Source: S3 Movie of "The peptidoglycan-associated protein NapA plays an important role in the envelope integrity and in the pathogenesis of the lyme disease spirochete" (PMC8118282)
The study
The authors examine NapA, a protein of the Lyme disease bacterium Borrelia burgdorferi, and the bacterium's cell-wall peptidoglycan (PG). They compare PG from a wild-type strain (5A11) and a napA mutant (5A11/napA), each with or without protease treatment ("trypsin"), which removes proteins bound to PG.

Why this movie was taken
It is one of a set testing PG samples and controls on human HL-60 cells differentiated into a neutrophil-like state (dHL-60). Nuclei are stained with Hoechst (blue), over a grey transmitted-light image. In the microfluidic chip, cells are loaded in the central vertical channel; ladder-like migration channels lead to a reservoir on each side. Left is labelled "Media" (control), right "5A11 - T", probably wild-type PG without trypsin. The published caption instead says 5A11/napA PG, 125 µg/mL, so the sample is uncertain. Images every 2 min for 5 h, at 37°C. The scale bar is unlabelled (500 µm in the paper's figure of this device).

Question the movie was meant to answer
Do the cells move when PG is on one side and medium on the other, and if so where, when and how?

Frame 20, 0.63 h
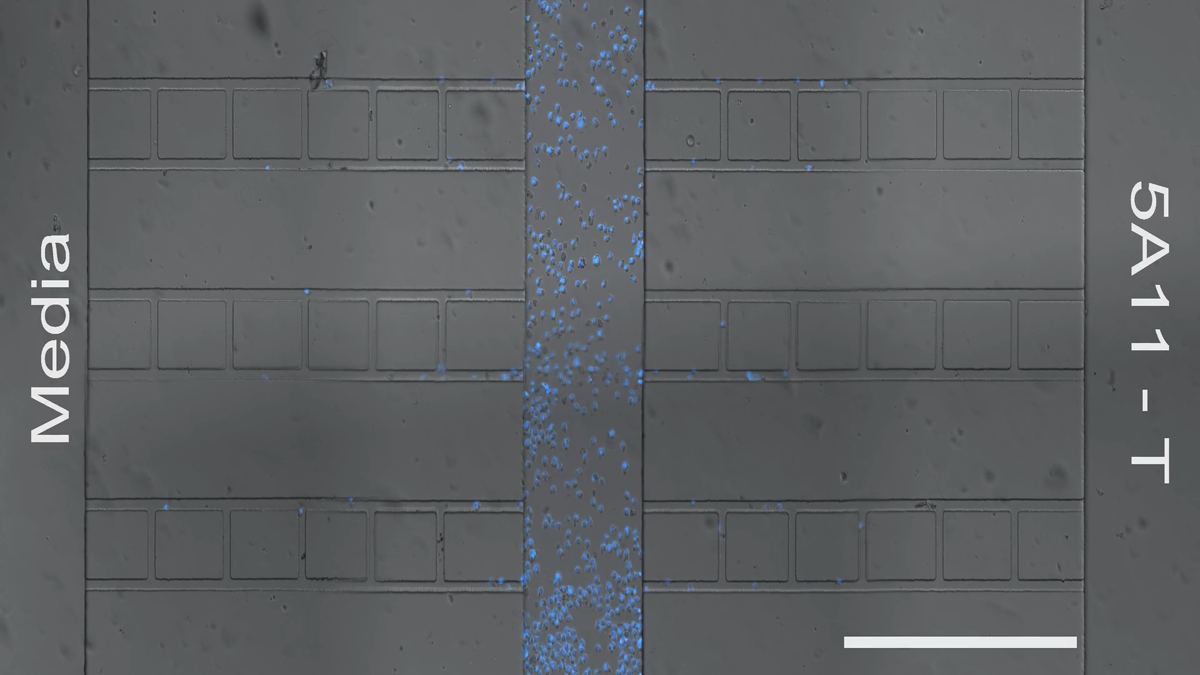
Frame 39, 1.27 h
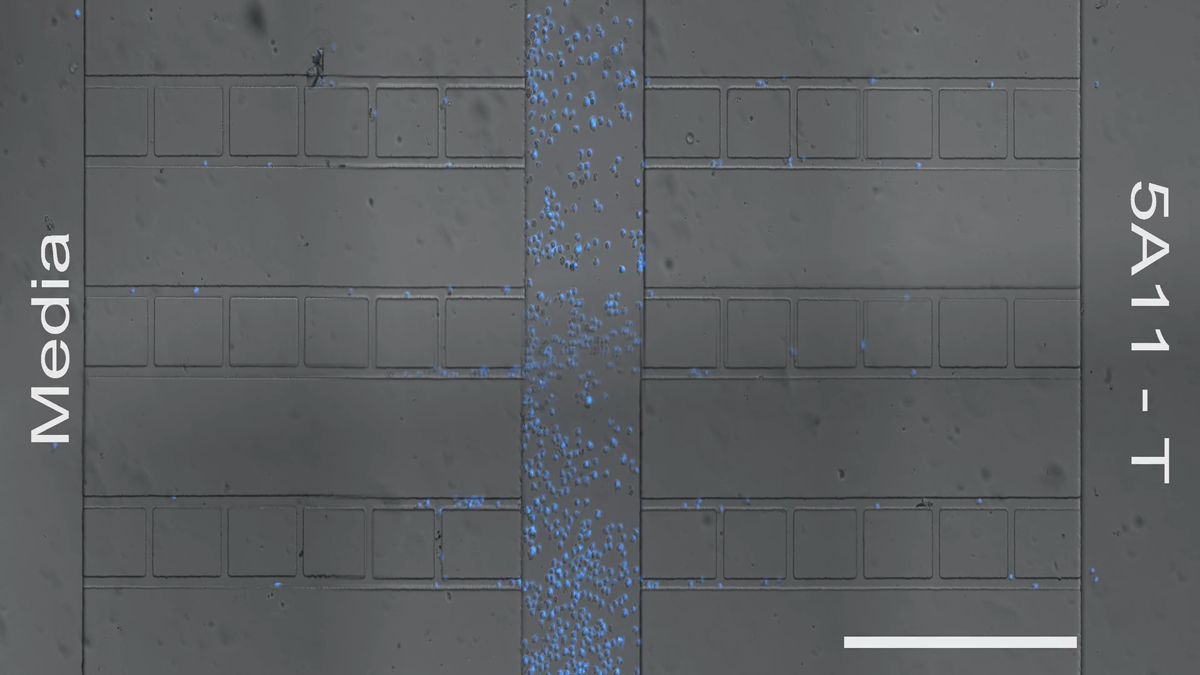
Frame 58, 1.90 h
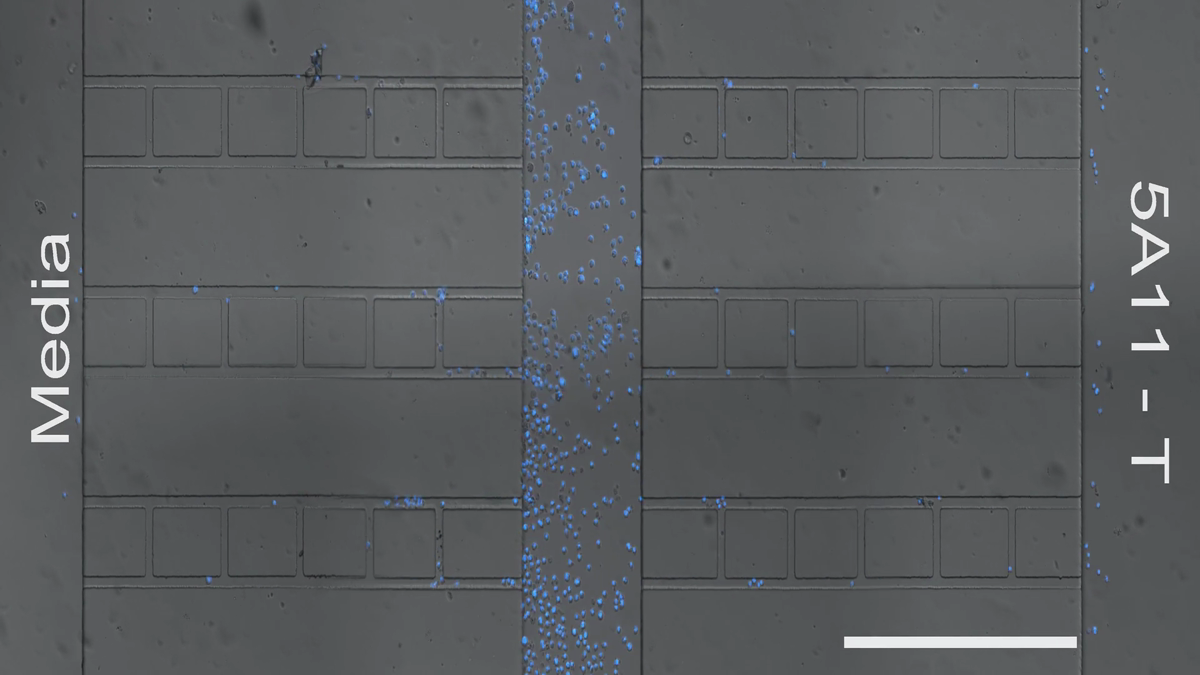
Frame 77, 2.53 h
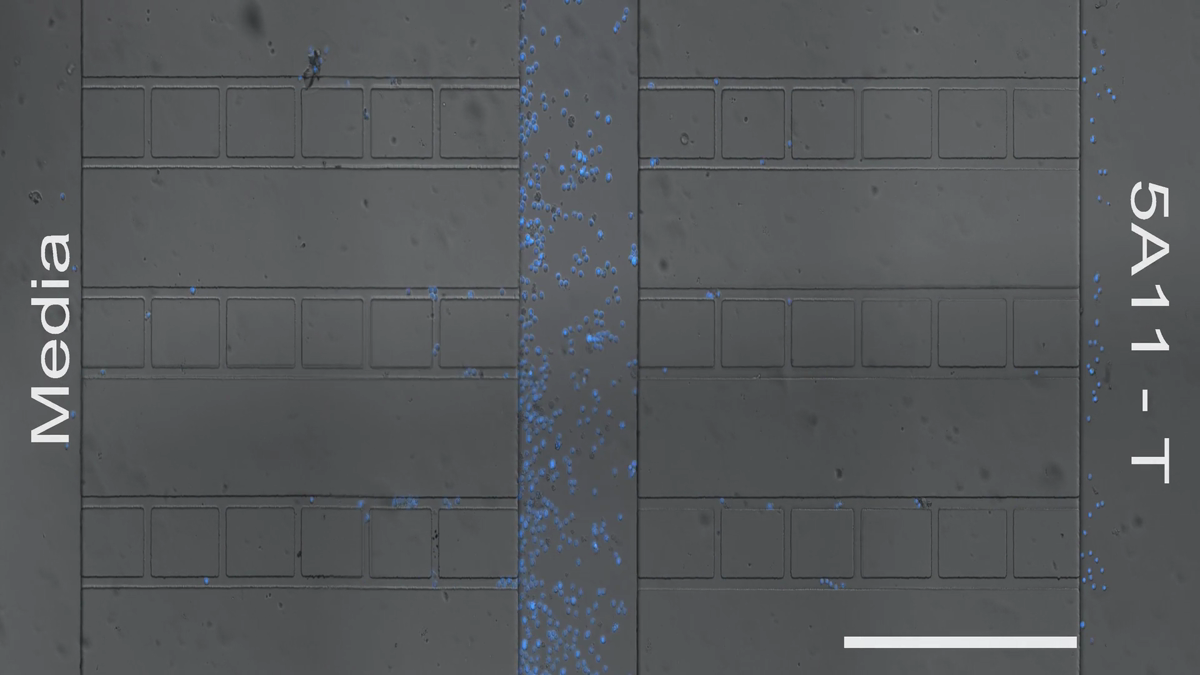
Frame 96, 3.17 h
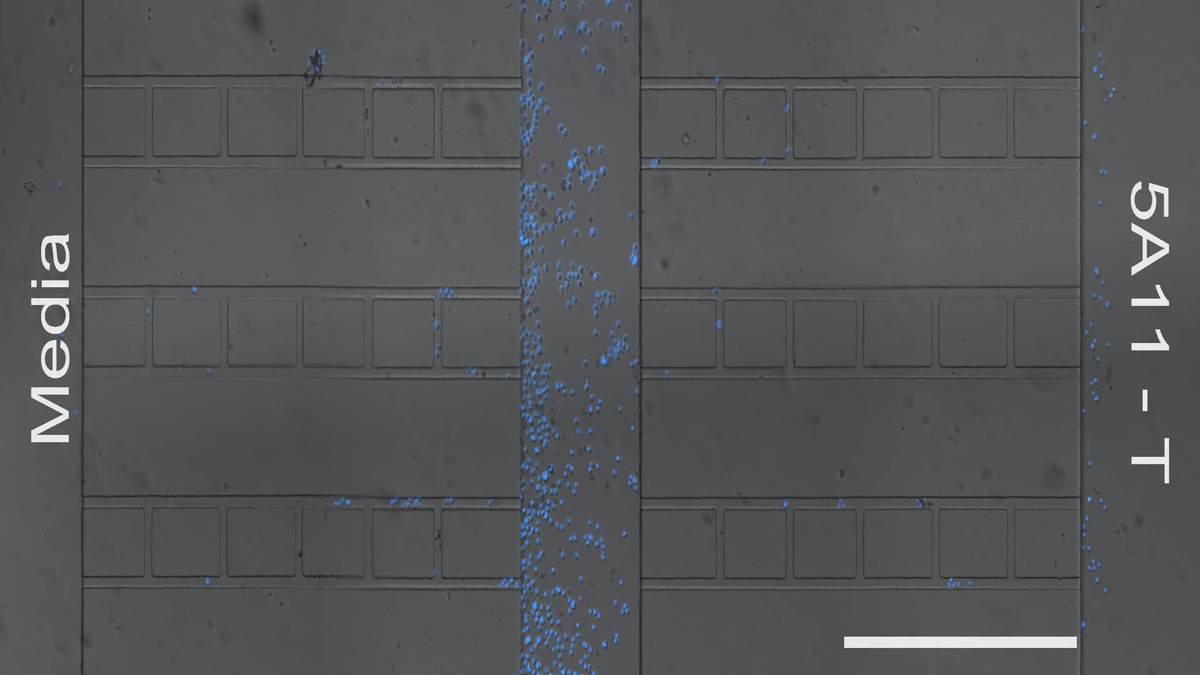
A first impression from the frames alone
Completed crossings become one-sided about an hour after an even start, in one wave that then ends. Entry is similar on both sides at 0.63 h. PG-reservoir nuclei then reach just over twenty at 1.90 h and about forty at 2.53 h, with no clear gain afterwards; the medium side shows about five or fewer. Strong chemotaxis should bias entry early, so a late wave suggests a slowly arriving gradient, a short response, retention or flow. The loading channel is still well stocked when the wave ends, so lack of cells is not the reason.

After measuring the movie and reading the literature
One-sided crossings end as cells slow everywhere
In this one movie, neutrophil-like cells entered both sides of a chip evenly but about nine to ten times more ended up in the bacterial cell-wall reservoir, and the wave faded by about 2.5 hours as cells slowed on both sides, as they also did in all five other movies examined.

Several needed tests could not be run: a second chip of this condition, a gradient dye, swapped reservoirs, reduced UV. No cause is therefore established.

Neutrophil-like cells were placed between medium and, by the on-image label, wild-type Borrelia peptidoglycan. The first reader saw an even start, then a one-sided wave of completed crossings that ended with cells still available. The counts confirm this for this one chip. At 0.63 h each side's ladders held 24 nuclei. The peptidoglycan reservoir rose from 5 nuclei at 1.57 h to 22 at 1.90 h and 41 at 2.53 h, ending at 44; the medium side ended at 5. First-hour entries were 29 and 25. About 270 nuclei remained in the centre.

Other movies change what the timing means. With fMLP, arrivals also come mainly after one hour and level off (7 at 0.97 h, 82 at 2.53 h, 77 at 5 h). A ladder of roughly 950 um at 11 um/min takes about 1.4 h, so lateness is largely transit (inference). What differs is entry: fMLP ladders hold 42 versus 4 by 0.33 h. S3 arrivals still lag fMLP by about half an hour, so a slow gradient may contribute.

The end coincides with general slowing. In six of six movies, medium-only included, the moving fraction falls from 0.59-0.98 to 0.08-0.32 by 4-5 h, and only 10 of 371 ladder entries come after 2.5 h. It is gradual: 41-45% of S3 cells, and 65% of central napA-plus-trypsin cells, still move at 2.5-3 h. The plateau is thus not evidence that the peptidoglycan signal ended, but slowing as its cause is inferred, and UV on Hoechst is only a suggestion.

The bias is probably real: absent in the medium, napA and napA-plus-trypsin movies, weak in trypsin-treated wild type. Against it, tracked mid-ladder crossings (13 versus 15) and step directions are alike on both sides; tracking missed most exits, so this is inconclusive. Steady flow fits poorly, though central cells drifted slightly rightward during the burst. Retention may contribute: 48 of 56 tracks persist.

The paper reports the endpoint bias (Fig 6C) and speed (S4 Fig), with no time course in what was read. The nearest known result is a recruitment plateau with cells left over (PMC5507070); the same chip has published 5-h counts, curve unseen (PMC6422936). What is left is a caution: in these six movies nearly all entry happens in the first half of the 5-h assay.

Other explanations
1) Slowly arriving PG gradient. For: even entry (25 vs 29), about 0.5 h lag behind fMLP. Against: fMLP exits are late too; the chip paper reports gradients in under 15 min, for dextran and small attractants, not PG, which is larger and may be slower. Contributes, about 40%; sole cause, about 12%.
2) PG-specific short response or gradient decay ends the wave. Against: entry also ends on the medium side and cells slow in media/media. Not excluded, about 15%.
3) Rightward flow. Against: central mean velocity mostly leftward (-0.81 to +0.39 um/min); left-ladder cells move left and right-ladder cells right at frames 31-60. For: central velocity is +0.39 in frames 49-54, during the burst; both ladders drift right after frame 67, after most arrivals. No tracer. About 10%.
4) Retention in the PG reservoir. For: 48 of 56 tracks persist. Against as sole cause: medium-side arrivals show no hysteresis-tested re-entry, though plane crossings there were 13 out, 10 back, probably wall jitter. Contributes, about 40%.
5) Chance chip-to-chip bias: one chip; not testable here, about 15%.
6) Depletion of cells: excluded (about 270 remain).
7) Bleaching or detection loss: unlikely; peak blue and counts hold.

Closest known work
Nearest: PMC5507070 (opened in part): neutrophil recruitment plateaus near 90 min despite persisting gradients and unrecruited cells, attributed to gradient stabilisation. Same: plateau with cells left. Differs: dHL-60, PG, and here a medium-only chip also slows.
PMC8118282 (source, opened in part): endpoint bias reported; time course not seen.
PMC6422936 (opened in part, same chip): gradients in under 15 min, modelled stable for 600 min; counts over 5 h plotted (legend read, curve not seen), fMLP/LTB4, no PG. Its curves may already show the plateau.
PMC7804120 (opened in part): DMSO dHL-60 arrest, oscillation and retrotaxis; no general slowing in time in the passages read.
PMC11468280 (opened in part): Hoechst dose and proliferation, phototoxicity concern; not migration.
Left as new: only the measured time course for this sample and the slowing in 6 of 6 of this paper's movies.

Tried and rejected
A check gave no output; rerun as a check. Alignment failed on the media movie (zero shift) and was replaced by wall profiles. Late exit and re-entry counts at one wall plane were dominated by jitter of cells on the wall, so reservoir counts were used. Hysteresis crossings miss most exits (7 tracked against 41-44 counted) and cannot locate the bias. Step persistence and reversal rates showed no clear side difference in S3. My earlier wording that cells stop everywhere at about 2.5 h was too strong: they slow from about 1.5 h and are near the jitter floor by 4-5 h. No literature on Hoechst/UV arrest of dHL-60 migration was found.

